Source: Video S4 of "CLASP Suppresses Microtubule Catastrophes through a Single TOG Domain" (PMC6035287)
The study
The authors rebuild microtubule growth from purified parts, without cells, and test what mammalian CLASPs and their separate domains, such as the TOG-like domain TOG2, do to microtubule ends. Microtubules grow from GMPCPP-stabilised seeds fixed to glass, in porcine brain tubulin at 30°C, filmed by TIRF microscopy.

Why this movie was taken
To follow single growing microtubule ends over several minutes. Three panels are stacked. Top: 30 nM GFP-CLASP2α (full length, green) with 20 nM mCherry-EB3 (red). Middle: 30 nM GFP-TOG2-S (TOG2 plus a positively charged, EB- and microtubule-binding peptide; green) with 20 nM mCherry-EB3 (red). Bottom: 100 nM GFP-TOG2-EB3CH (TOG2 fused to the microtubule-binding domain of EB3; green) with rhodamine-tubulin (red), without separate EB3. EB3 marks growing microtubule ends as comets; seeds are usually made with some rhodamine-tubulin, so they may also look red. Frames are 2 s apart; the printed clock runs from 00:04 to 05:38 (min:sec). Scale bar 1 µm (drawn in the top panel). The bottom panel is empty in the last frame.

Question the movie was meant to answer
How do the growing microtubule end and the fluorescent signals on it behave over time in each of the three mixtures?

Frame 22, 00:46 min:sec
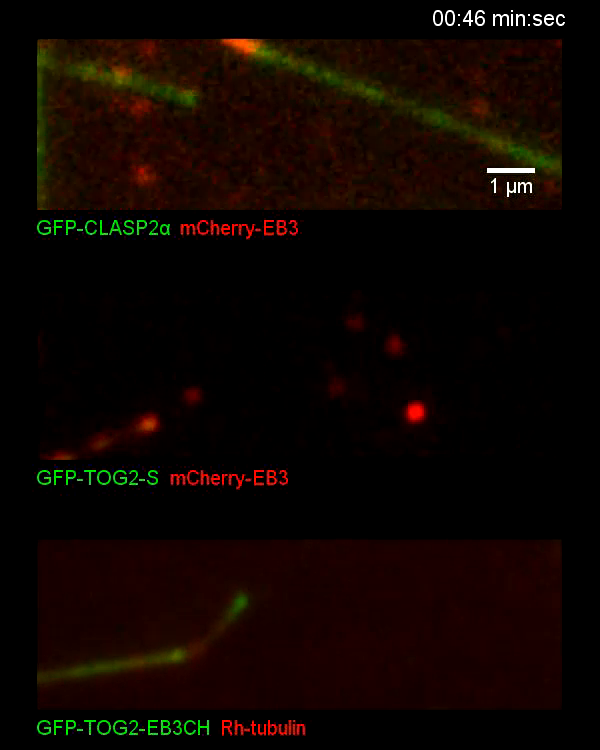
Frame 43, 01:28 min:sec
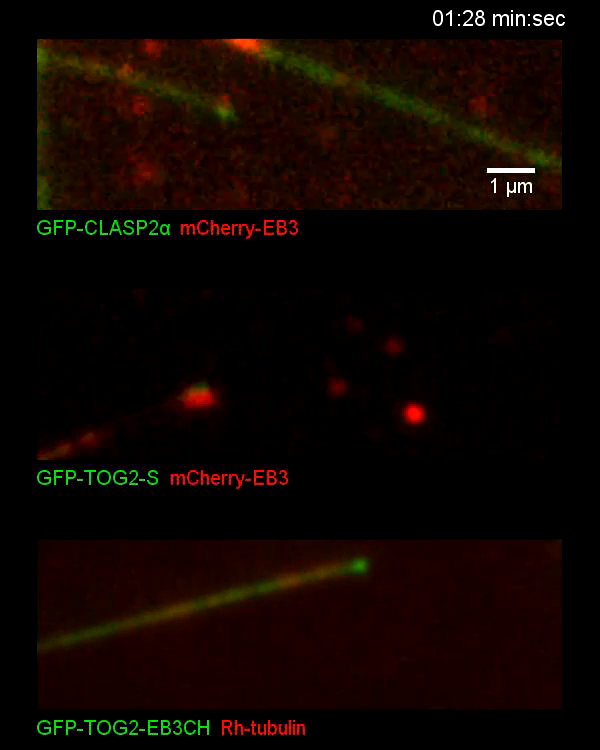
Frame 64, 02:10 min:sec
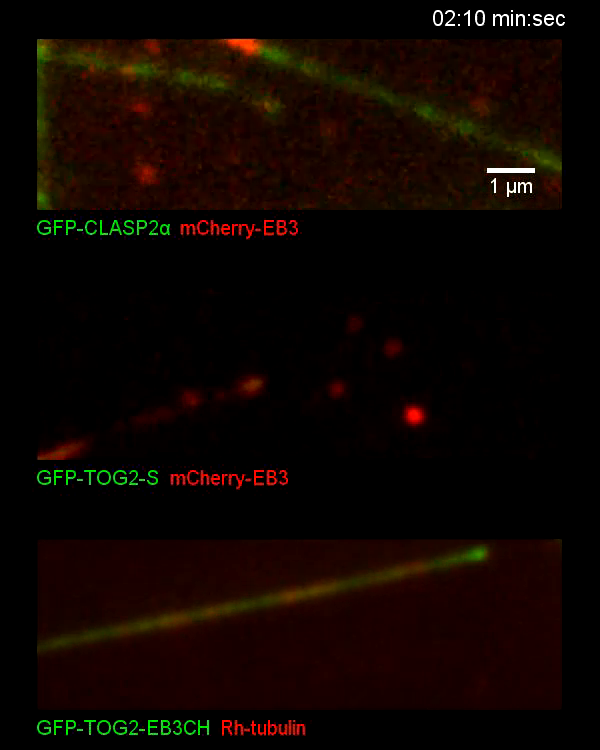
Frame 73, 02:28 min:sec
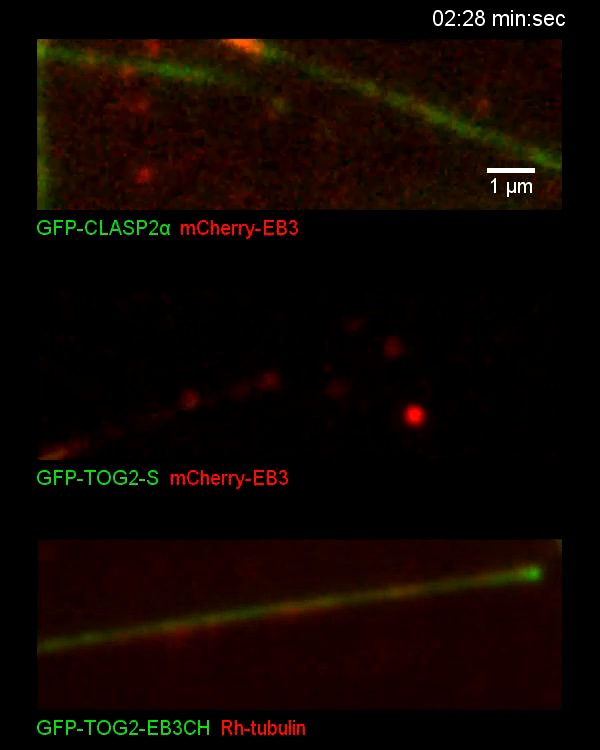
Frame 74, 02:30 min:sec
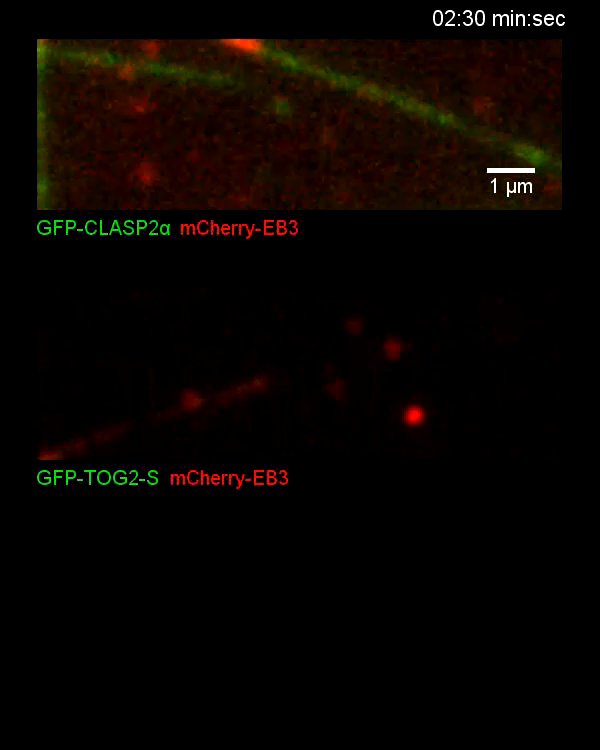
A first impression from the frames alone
A TOG2-S/EB3 front starts minutes late, far behind a growing tip, and catches up. Seen: the comet splits early (about 00:20-00:26). The leading comet then runs for more than 2.5 min ahead of lattice with little EB3 and almost no TOG2-S. From about 03:06 a second front starts near the base about 4 µm behind the tip, advances steadily past stuck EB3 spots and merges by about 04:44. Known: uneven ends with lagging protofilaments occur and CLASPs favour their stabilisation. Inference: a partial lattice of several µm survived for minutes and was completed from behind by growing protofilaments with their own EB-binding cap. The long delay and the length of lattice at risk are unusual. A second microtubule growing along the first could look the same.

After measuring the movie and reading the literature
Incomplete microtubule tip is filled in from behind
One growing microtubule ran ahead for minutes on what looks like a partial wall, and a second front then grew up from behind and caught the tip; this is the "tip repair" the movie was made to show.

Microtubules are tubes of about 13 protofilaments. If some stop growing while others continue, the tip becomes a partial wall that can fall apart. The first reader thought one TOG2-S/EB3 microtubule showed such a wall surviving for minutes and being completed from behind. Two tests cannot be run here: tubulin is unlabelled in this panel, and there is no matching movie without TOG2-S. Protofilament number and a role for TOG2-S are therefore inferred.

The observation holds in 1 of 1 microtubules. One EB3 comet becomes two at frames 9-14. In the kymograph the rear edge makes little net advance until about frame 91, some 160 s, though automatic tracking of it failed, while the leading comet grows at about 1.5 µm/min. The lattice between has about 35-45% of the repaired EB3 signal and almost no visible TOG2-S, exaggerated by black clipping. From frames 91-93 a front leaves the old stall region, 4.4-5.5 µm behind the tip, advances at about 3.7 µm/min overall but unevenly, and joins it at frames 141-142. One tip continues at 1.9 µm/min.

Some measurements do not match the paper's averages. The leading comet dimmed only for a while and was back to full strength with the gap open, it did not clearly slow, the rear comet did not brighten, and sideways movement gave no consistent stiffening. A second microtubule along the first is thus not excluded by this panel alone. It remains unlikely: the front starts at the stall site, outruns the tip, and neither overshoots nor separates afterwards.

The same sequence appears in the CLASP2α panel and in 1 of 4 other movies, the cell movie.

None of this is new. The legend names the panel 'MT tip repair', and the text defines it by two comets, a faster rear comet, missing protofilaments and bent ends. Figure 7 plots kymographs, reduced gap signal, speeds, comet intensities and labelled tubulin from other microtubules. Figure S7 gives means of 54 s and 1.6 µm with tails near 200 s and 5 µm. Later papers report catching-up comets with drugs (PMC8713758) and CLASP or TOG2-S closing partial sheets (PMC7280784).

What is left is one event at the extreme of the reported range. Observation confirmed, interpretation supported as the authors' own, already in the source paper.

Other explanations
(1) A second microtubule growing along the first (about 6%; not excluded by this panel alone). For: a second moving EB3 end, brighter lattice behind it, and points (a)-(c): a full-strength leading comet and an evenly bright rear comet. Against: the front starts where the early comet stalled, is faster than the tip overall (3.7 versus 1.96 µm/min), and after reaching the tip neither overshoots nor separates. Lattice behind the stalled edge is already bright before the front starts (EB3 80, TOG2-S 24, versus about 50 and 10 after repair), so the repaired level is not a doubling; that window is brighter than repaired lattice and may include stalled-end or seed signal, so it is weak support. (2) Dim stretch lifted out of the TIRF field (about 2%). For: the free end bends. Against: its far end stays bright and the boundary is a moving front; lift may add to the dimness. (3) Compression, splice or stuck-spot artefact (<1%): the display is clipped and compressed, but the front moves through about 45 frames past fixed spots in both channels.

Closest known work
Nearest: PMC6035287 (source; opened): same movie, same event type, same interpretation; only this one event's stall length is not stated. PMC8713758 (opened, passages): split, catching-up EB3 comets when stalled protofilaments regrow; same mechanism, but with microtubule-stabilising drugs. PMC7280784 (opened, passages): CLASP2α and TOG2-S convert partial protofilament sheets into complete tubes and CLASP repairs damaged lattice; there the substrates are kinesin-5 sheets and laser or Taxol damage, not spontaneous tip splitting. Doodhi et al. 2016 (eribulin, split comets): not found in the search and not opened; known only through citations in the papers above. Left as new: nothing beyond the length of one event.

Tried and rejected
A fixed-line kymograph lost the leading comet when the tip bent; replaced by a wide-band column-maximum kymograph. The first tracking script failed on frames with no green tip; rerun. Rear-edge tracking in frames 12-95 was unreliable (often pinned at the 70 px limit), so its fitted speeds (-0.28, 0.08 µm/min) are not used. The green-edge rear speeds for frames 92-106 and 107-122 had low r2 (0.61, 0.43) and were replaced by a check. The top-panel leading speed for frames 50-105 (0.04) was a tracking failure. Sideways-movement spread was inconclusive: step sd 0.9-1.9 px in the gap, 0.6-0.7 just before the merge, 1.2-1.9 after it. Fast final closure (about 1 µm in 3-4 frames) was considered, but rests on too few frames and is of the order of the paper's rear-comet mean.

